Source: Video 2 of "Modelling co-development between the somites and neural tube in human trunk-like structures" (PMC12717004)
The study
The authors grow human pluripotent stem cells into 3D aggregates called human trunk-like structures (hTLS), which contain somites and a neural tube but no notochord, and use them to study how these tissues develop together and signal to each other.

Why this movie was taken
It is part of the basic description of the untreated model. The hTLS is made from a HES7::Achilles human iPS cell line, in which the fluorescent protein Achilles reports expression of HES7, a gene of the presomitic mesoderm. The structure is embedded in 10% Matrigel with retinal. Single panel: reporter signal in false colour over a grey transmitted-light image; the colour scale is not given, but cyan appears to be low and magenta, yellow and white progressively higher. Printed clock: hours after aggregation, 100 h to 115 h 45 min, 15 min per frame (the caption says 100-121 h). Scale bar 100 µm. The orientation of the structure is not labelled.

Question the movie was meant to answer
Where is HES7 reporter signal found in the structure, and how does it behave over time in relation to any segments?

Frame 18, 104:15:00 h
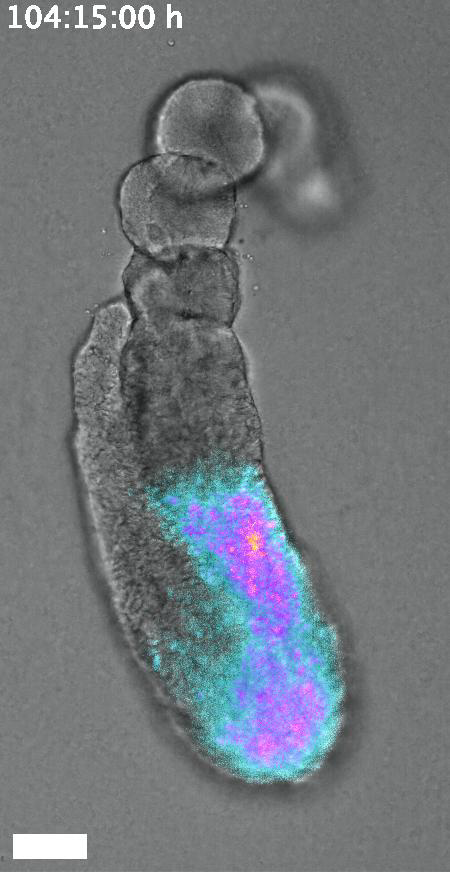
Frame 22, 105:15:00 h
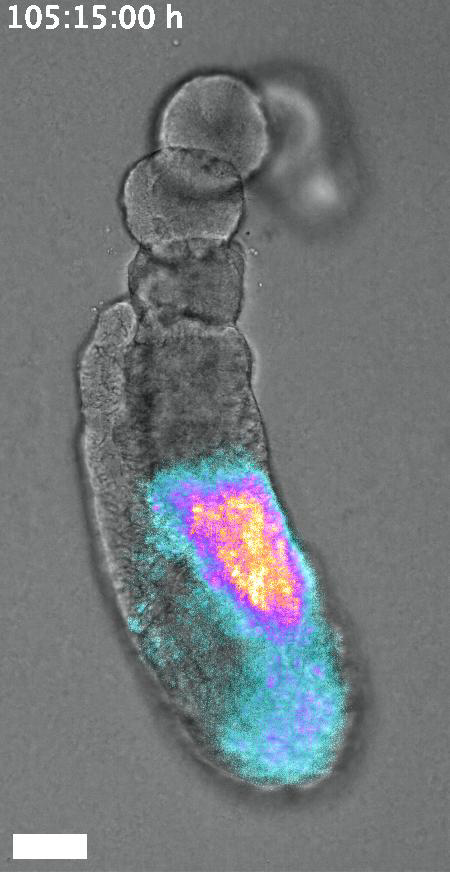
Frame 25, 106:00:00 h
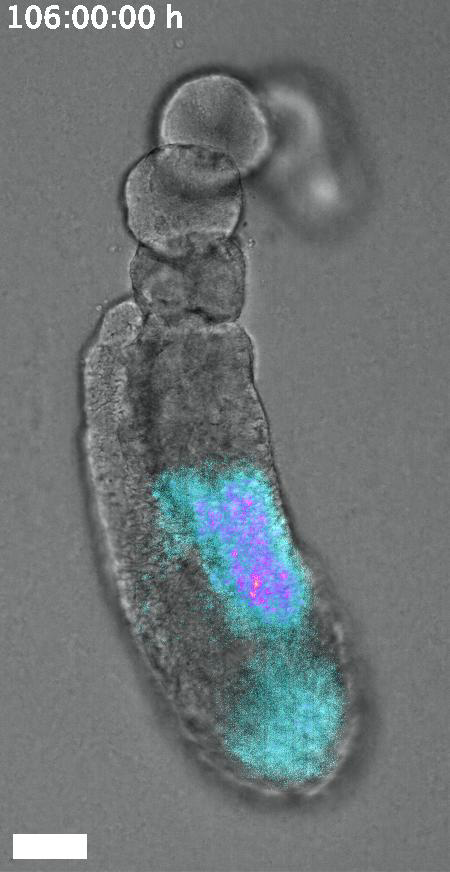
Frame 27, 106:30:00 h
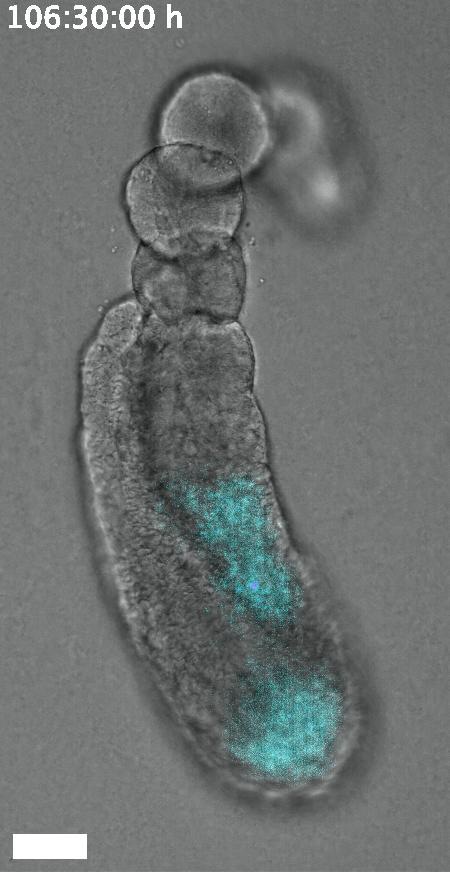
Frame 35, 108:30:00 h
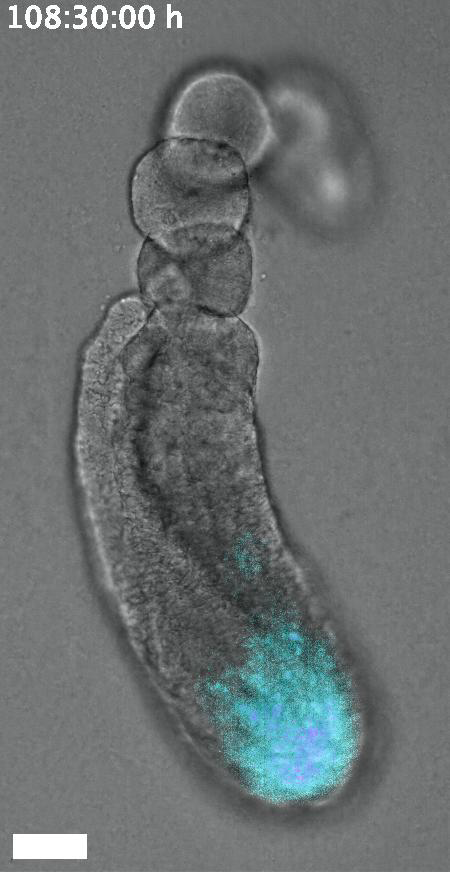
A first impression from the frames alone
The order of HES7 activity inside the band reverses: toward the tip in the 105 h cycle, nearly stationary at 110 h, anteriorward at 115 h. Seen: at 104:15 the brightest focus lies in the anterior half of the band. From 105:15 through 106:30 the strongest cells and the last surviving cluster lie posteriorly, a shift of very roughly 50 µm, larger than the tissue drift over that time. In the 110 h cycle the focus hardly moves. In the 115 h cycle posterior cells lead and the core then moves anteriorly by nearly 50 µm. The whole-axis rise still goes from tip to band in every cycle. Known: a segmentation-clock phase wave is expected to run posterior to anterior throughout. Inference: the phase gradient inside the band may be nearly flat or locally inverted, so its direction is set by noise, coupling from neighbours or the width of the domain. It may only become ordered once the domain shortens. Earlier notes said the order varied but did not describe a backward wave.

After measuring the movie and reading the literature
HES7 band flashes nearly together, then becomes ordered
In one human trunk organoid, the brightest part of a clock-gene band drifts tailward in one of three cycles, but the middle of that band is almost synchronous, with tailward cells only about 3-6 minutes late, and by the last cycle it shows an ordinary tail-to-head wave.

What cannot be tested comes first: this is one organoid, three usable cycles, 15 min frames, one projected view and a false-colour display. No other movie carries the reporter.

The segmentation clock normally sweeps from tail tip toward head. The first reader saw the brightest part of the HES7 band move tailward in one cycle and suggested a phase gradient that is flat or locally inverted and later becomes ordered.

The movement is real. After decoding the colours and correcting drift, the bright core moves 51 µm tailward in the 105 h cycle, little around the 110 h peak, and 60 µm headward in the 115 h cycle: tailward in 1 of 3 cycles. Saturation and drift are too small to explain it.

A moving maximum is not a wave. I timed each place by its own half-rise and half-fall. Across the whole band posterior cells are earlier, as normal, in 3 of 3 cycles: -5.7, -12.3 and -26.8 min per 100 µm. Artificial delays were recovered, so a band-wide reversal of 10 min per 100 µm would have been seen; adding that much delay with the normal sign makes the bright core run 155 µm the other way. The core is thus a hypersensitive indicator in a nearly synchronous domain.

A further test went partly the reader's way. With the edges removed, the centre of the 105 h band is weakly inverted: +2.9 min per 100 µm on the rise and +5.4 on the fall, the same sign at all 18 analysis settings. That is about 3-6 min over 120 µm, well below one frame. Only 16 of 939 distant block pairs are clearly inverted, against 228 normal. The 110 h centre is not clearly ordered; the 115 h centre is strongly normal, -31.6 on the rise.

So 'reverses' is wrong for the band, while 'nearly flat or locally inverted, later ordered' is supported for this structure. The overall axis slope stays similar and the tip-to-band lag falls from about 83 to 54 min, so a near-synchronous zone is lost. Whether noise, coupling, domain width or depth is responsible is untested.

The paper plots this structure as a kymograph in which the flat 105 h band is visible, but its text says only posterior to anterior, and it measures periods. Synchronous-to-graded change is known in mouse. Depth-resolved single-cell phases across the authors' 33 hTLS would decide.

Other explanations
1. Band-wide backward phase wave at 105 h. For: core +51 µm. Against: whole-band slope -5.7, amplitude-normalised centroid moves anteriorward 159 to 132 µm, only 16 of 939 distant pairs clearly inverted. About 0.03.
2. Local inversion confined to the band centre, the reader's 'locally inverted' option. For: +2.9 rise and +5.4 fall, same sign in all 18 settings; two foci 68 µm apart differ by roughly 8-12 min, posterior later (read from traces). Against: sub-frame size, 1 of 3 cycles, bootstrap ignores shared systematic error. About 0.5; it is compatible with the main explanation.
3. Display saturation. Against: at most 0.9% of pixels saturated, stable under gamma. About 0.02.
4. Tissue drift. Against: 0-1 px per frame gives at most about 12 µm in nine frames; central inversion persists at drift 0, 0.7 and 1.2 (rise +4.0, +2.9, +2.0; fall +5.4, +5.4, +5.1). About 0.03.
5. Depth, focus or overlapping mesoderm. Projected signal in a thick tilted tissue; cannot be tested. About 0.25 as a contributor to the weak inversion.

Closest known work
Nearest: PMC9340547 (Falk 2022, opened). Mouse Lfng oscillations begin quasi-synchronous, then phase difference and local phase-gradient slope grow over cycles as waves emerge. Same: near-synchronous to graded over successive cycles. Differs: gastrulating mouse, and there the total phase difference rises, whereas here tip-to-band lag falls. Left as new: the human trunk model, loss of a near-synchronous anterior zone, and a weak central inversion in one cycle.
PMC5497808 (opened): theory of zebrafish waves in which tissue shortening and changing wavelength alter the pattern; no synchronous zone in the passages read.
PMC9050736 (human somitoids, opened): HES7 waves run posterior to anterior by kymograph and two-region phase; no within-band analysis in the passages read.
PMC5869006 (mouse iPSM, opened): Hes7 waves radiate from a focus and become bi-directional, so direction can vary in cultured tissue.
PMC11643631 (opened): variable cell-autonomous timing in zebrafish PSM cells, a possible source of local scatter.
PMC11165719 and PMC8048467 (opened): cite Lauschke 2013 on phase-gradient scaling, which I did not open.
PMC7984840 (abstract opening only): local resynchronisation in zebrafish.

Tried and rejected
Tracking the brightest core as wave direction: rejected, because ±10 min per 100 µm flips or exaggerates it. My earlier statement that the core has no resolvable order: narrowed, since the edge-free window shows a weak inversion. Uniform steepening of the whole gradient: rejected. Long-range patch registration between dark intervals: correlations mostly 0.2-0.5, not used. The 100 h cycle has only its decay (fall about -4 min per 100 µm), so it was not used for ordering.

